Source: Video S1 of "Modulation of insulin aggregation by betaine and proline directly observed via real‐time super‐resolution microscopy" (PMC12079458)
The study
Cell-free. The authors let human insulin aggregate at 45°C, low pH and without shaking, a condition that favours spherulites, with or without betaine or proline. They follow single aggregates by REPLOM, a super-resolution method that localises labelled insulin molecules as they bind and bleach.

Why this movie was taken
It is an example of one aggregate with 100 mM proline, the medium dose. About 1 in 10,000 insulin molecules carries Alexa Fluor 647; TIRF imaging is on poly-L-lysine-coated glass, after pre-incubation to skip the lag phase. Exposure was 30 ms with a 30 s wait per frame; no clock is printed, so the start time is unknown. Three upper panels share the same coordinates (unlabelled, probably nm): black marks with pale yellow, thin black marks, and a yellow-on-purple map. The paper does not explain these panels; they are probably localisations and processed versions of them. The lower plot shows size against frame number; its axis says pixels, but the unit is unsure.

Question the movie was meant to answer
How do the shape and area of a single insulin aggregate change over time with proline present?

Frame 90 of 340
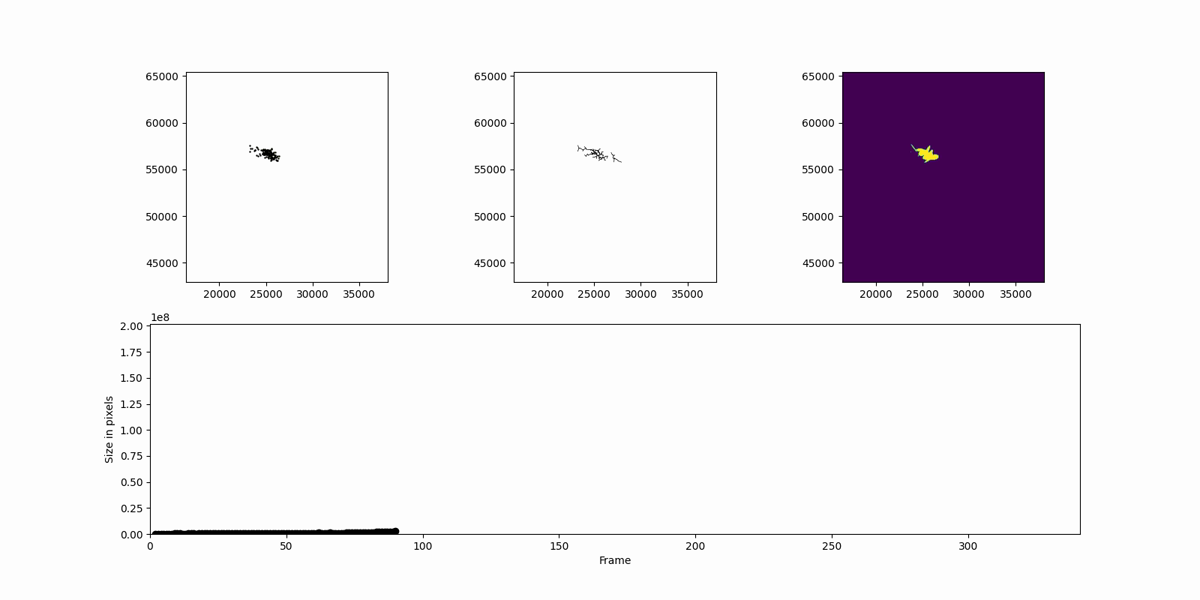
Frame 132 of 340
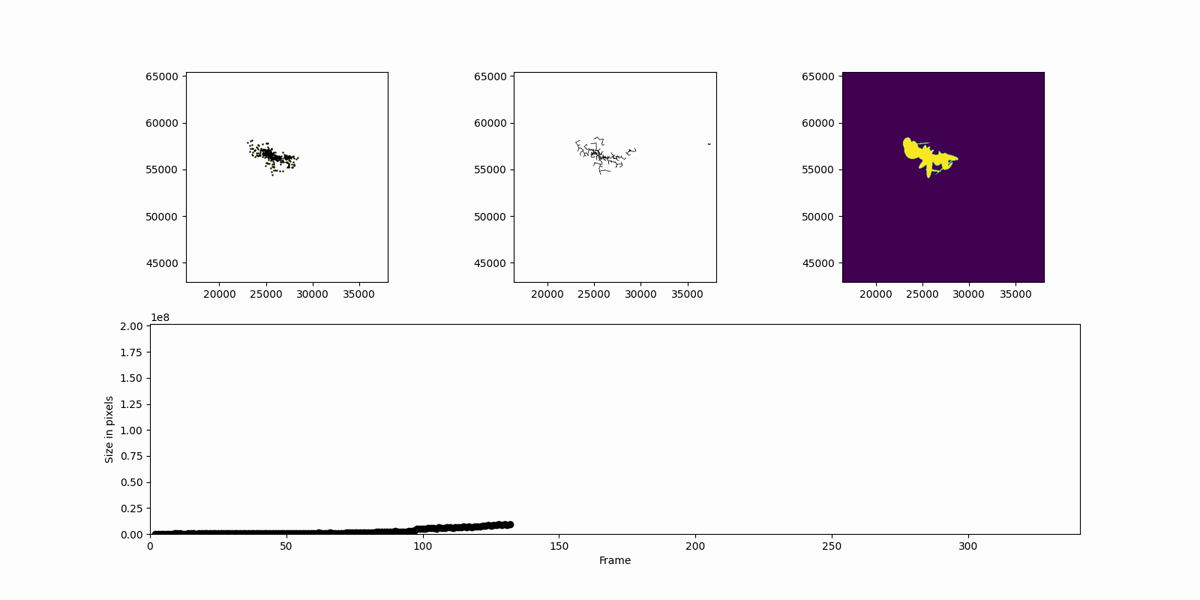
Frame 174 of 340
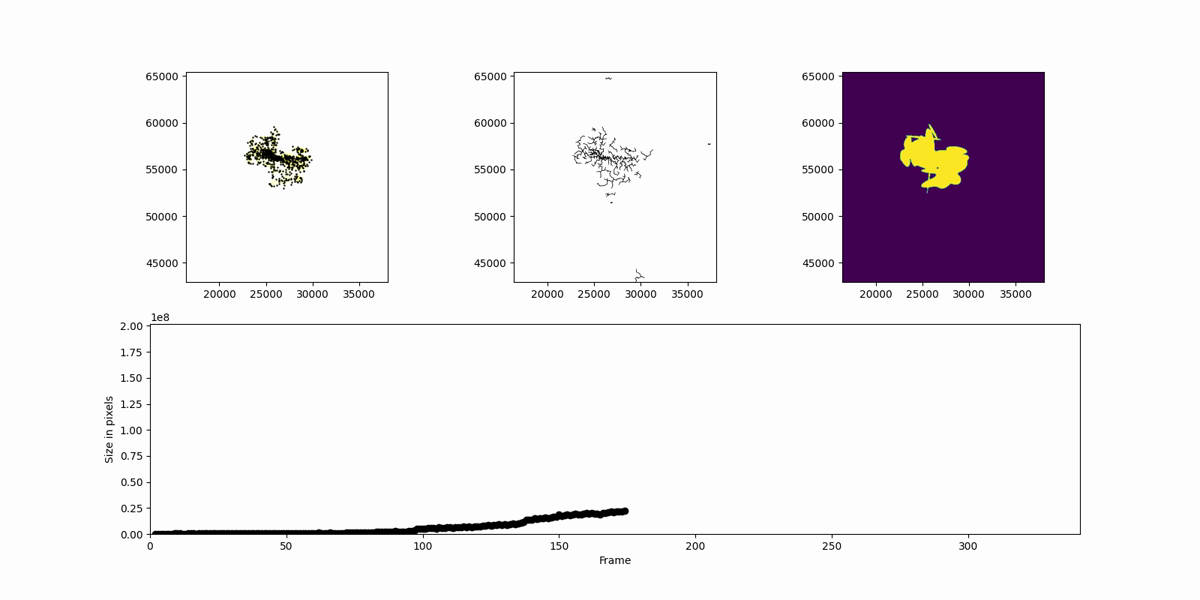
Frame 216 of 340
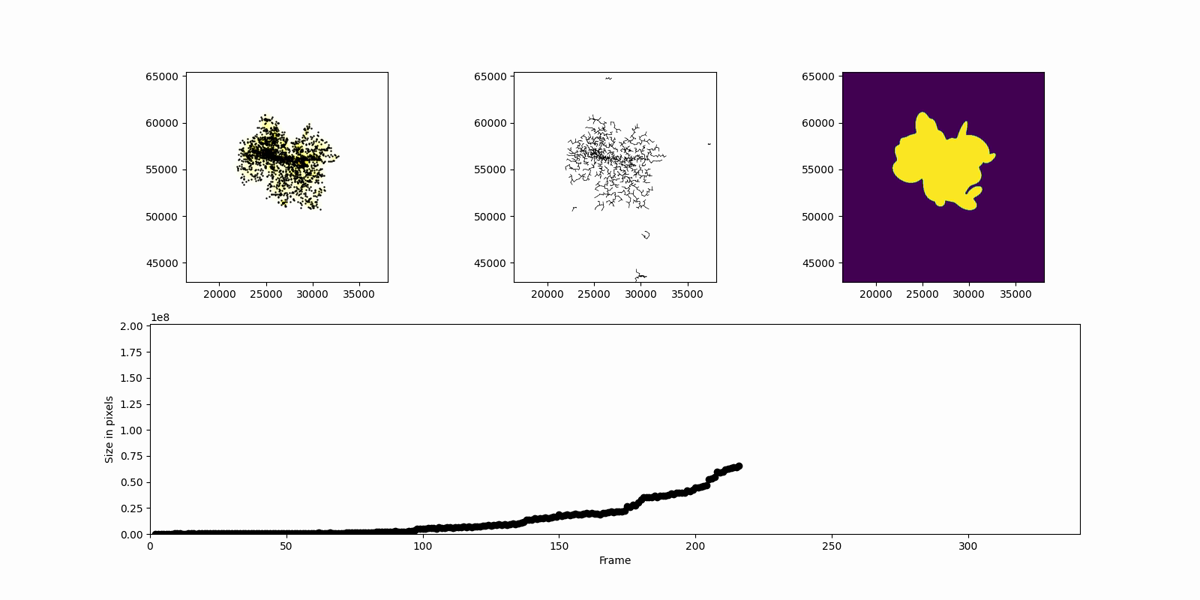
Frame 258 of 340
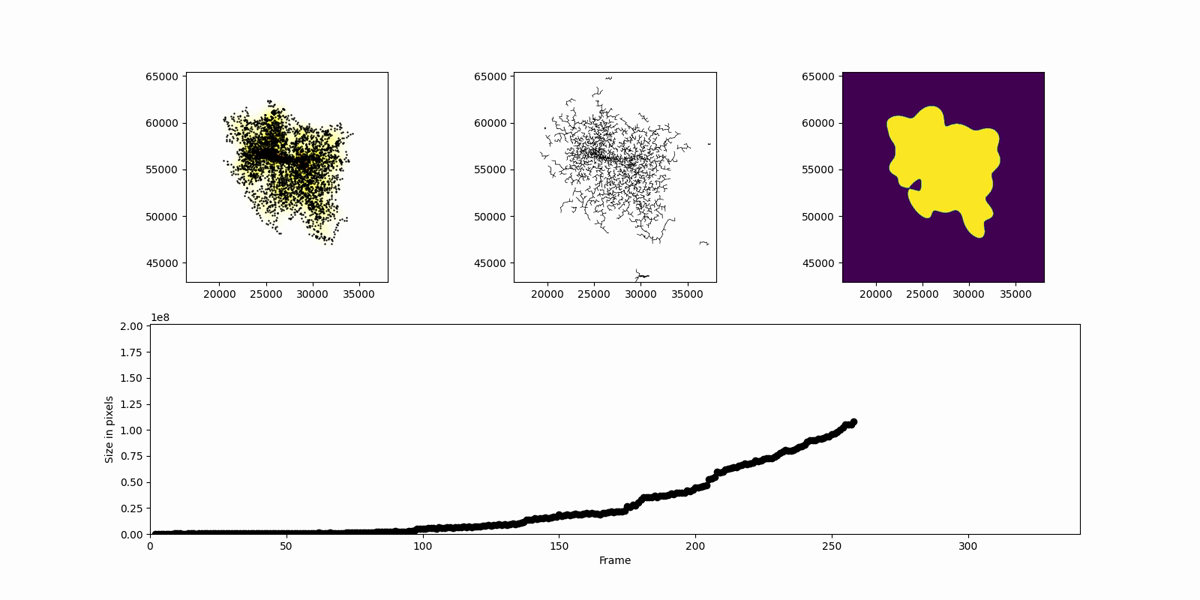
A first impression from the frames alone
The aggregate grows off-centre early, then advances about equally on all sides, leaving the seed permanently eccentric. Seen: by frame 216 localisations reach about 7 µm from the seed toward one end of the original line and about 6 µm toward the lower flank, but only about 3-4 µm toward the other end and the upper flank. From frame 216 to 340 all four sides gain a similar 4.5-6 µm, so the early bias is kept. The final reach is about 8 µm on the short sides and 12-13 µm on the long ones. Known: amyloid fibrils can elongate at different speeds from their two ends. Inference: polarity or chance branching sets the asymmetry while few tips exist, and many branched tips later make growth isotropic. An eccentric seed would mislead any analysis that assumes growth from the centroid. Readings are approximate, and the upper and right extents touch the panel limits, so late gains there are minimums.

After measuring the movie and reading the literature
Insulin spherulite grows lopsided early, then more evenly
A single insulin aggregate first spreads mainly to one side of its starting point and later expands by a roughly similar distance in most directions, so its starting point stays off-centre while the lopsidedness shrinks relative to its size.

First, what could not be tested: the cause of the asymmetry. That needs many ligand-free aggregates, raw localisations, axial position and a branching simulation, and none was available or run. Part of the reader's refuter was also met: some of the bias keeps growing after frame 216.

What is seen is one proline aggregate that begins as a patch, becomes a dense trunk and ends as a bushy disc about 19 µm across. At frame 216 its front lay 6.9 µm from the seed on the right and 7.7 µm at the lower right, but 3.0 µm on the left and 3.5 µm above. At frame 340 it lay 12.3, 14.0, 7.9 and 8.0 µm away. The right-left difference hardly changed, 4.0 to 4.4 µm. Mean gain over sixteen directions was 5.1 ± 1.15 µm, and a constant added distance fits better than proportional enlargement.

Equal on all sides is too strong. Gains span 2.3 to 7.1 µm and the leading sides gain slightly more. The lower-upper difference in a central band grows from about 1.5 to 3.2 µm, although the sector measure gives only 3.2 to 3.9, and the centroid offset rises from 2.7 to 3.6 µm. Relative eccentricity falls, from 0.62 to 0.38. The left front crept for 140 frames and then advanced in a burst, so the evenness is an average over time. A disc on the earlier centroid fits almost as well as uniform dilation. Drift, judged from one small cluster, is too small to explain a 4 µm bias.

Early off-centre growth appears in 3 of 3 movies. More even late growth appears in 2 of 3: here and in the betaine spherulite called isotropic, whose offset is almost flat after frame 367 but whose offset direction had changed earlier. The small betaine aggregate stays uneven. So neither proline nor the anisotropic label is needed, but without a ligand-free movie nothing can be said about ligands.

Chance placement of a few early tips is my preferred cause, at 0.4. A joining second nucleus, tilt or surface contact, and unequal fibril ends remain open.

The source paper shows this aggregate in Fig. 3a, off-centre trunk included, and describes a linear phase followed by branching, without measuring direction. Its cartoon is symmetric. The group's 2022 paper already reported an initial preferential direction and asymmetric spherulites. What is left is a measured detail in two spherulites: later growth is nearer additive than proportional. It is real, but modest and largely expected.

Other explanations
Unequal fibril ends (0.15). For: reported for Aβ, with pauses at the slow end; W nearly stalls for about 140 frames. Against: W later advances nearly as fast as E (4.1 v 4.9 µm over f240-340); bias also points S/SE, off the trunk axis; the trunk is not a resolved single fibril. The f90 W lead is weak evidence because panel 2 differs.

Second nucleus or joining aggregate on the E/SE side (0.2). For: E jump near f97, separate piece in panel 2 at f90, SE streak in Fig. 3a; SEMORE links anisotropic structures to multiple nucleation sites. Against: the gap fills into a continuous trunk; linking rules alone could make the jump.

Three-dimensional geometry or surface contact (0.2). For: TIRF sees a thin layer (inference). Against: asymmetric spherulites were also seen in solution. Not testable here.

Stage drift (below 0.05): bounded by one small cluster only.

Cluster rules or sparse labelling as the source of the whole bias (below 0.1): Fig. 3a, with background points, shows the same side. They can create single steps and exaggerate stalls.

Local depletion or a hidden neighbour (below 0.05): no neighbour is visible in Fig. 3a; not excluded.

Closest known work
Nearest: PMC9392779 (opened), same laboratory and method, no ligand. It reports 'initially a preferential direction', asymmetric and symmetric two-sided spherulites, and a linear then branching part. Left as new: front distance by direction from the seed, and that later advance is nearer additive than proportional, in 1 proline and 1 betaine spherulite. I read passages, not its supplement. 

PMC10897458 (opened): SEMORE; symmetry features are taken about the centre of mass, not the seed. 

PMC8187732 (opened): Aβ fibrils elongate at different speeds at their two ends; different protein, single fibrils, no spherulite. 

Search results only, not opened: PMC10288637, PMC12912973.

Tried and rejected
Proportional enlargement about the seed and seed-centred disc fit worse than uniform dilation; a disc on the earlier centroid fits nearly as well, so dilation is not uniquely favoured. Drift bounded. Bottom debris inflated S reach, so it was masked. First S2/S3 run used frame 1, with default axes, giving a false seed; discarded and repeated. A clean pause of the W front is not claimed: fronts are percentiles of sparse marks and jump when clusters link. An unchanged ('frozen') offset, as I first worded it, is withdrawn for S1. No branching simulation was run, so chance was not tested as a null. Seven literature searches gave no direction-resolved front measurement for amyloid spherulites; these cover titles and abstracts only.

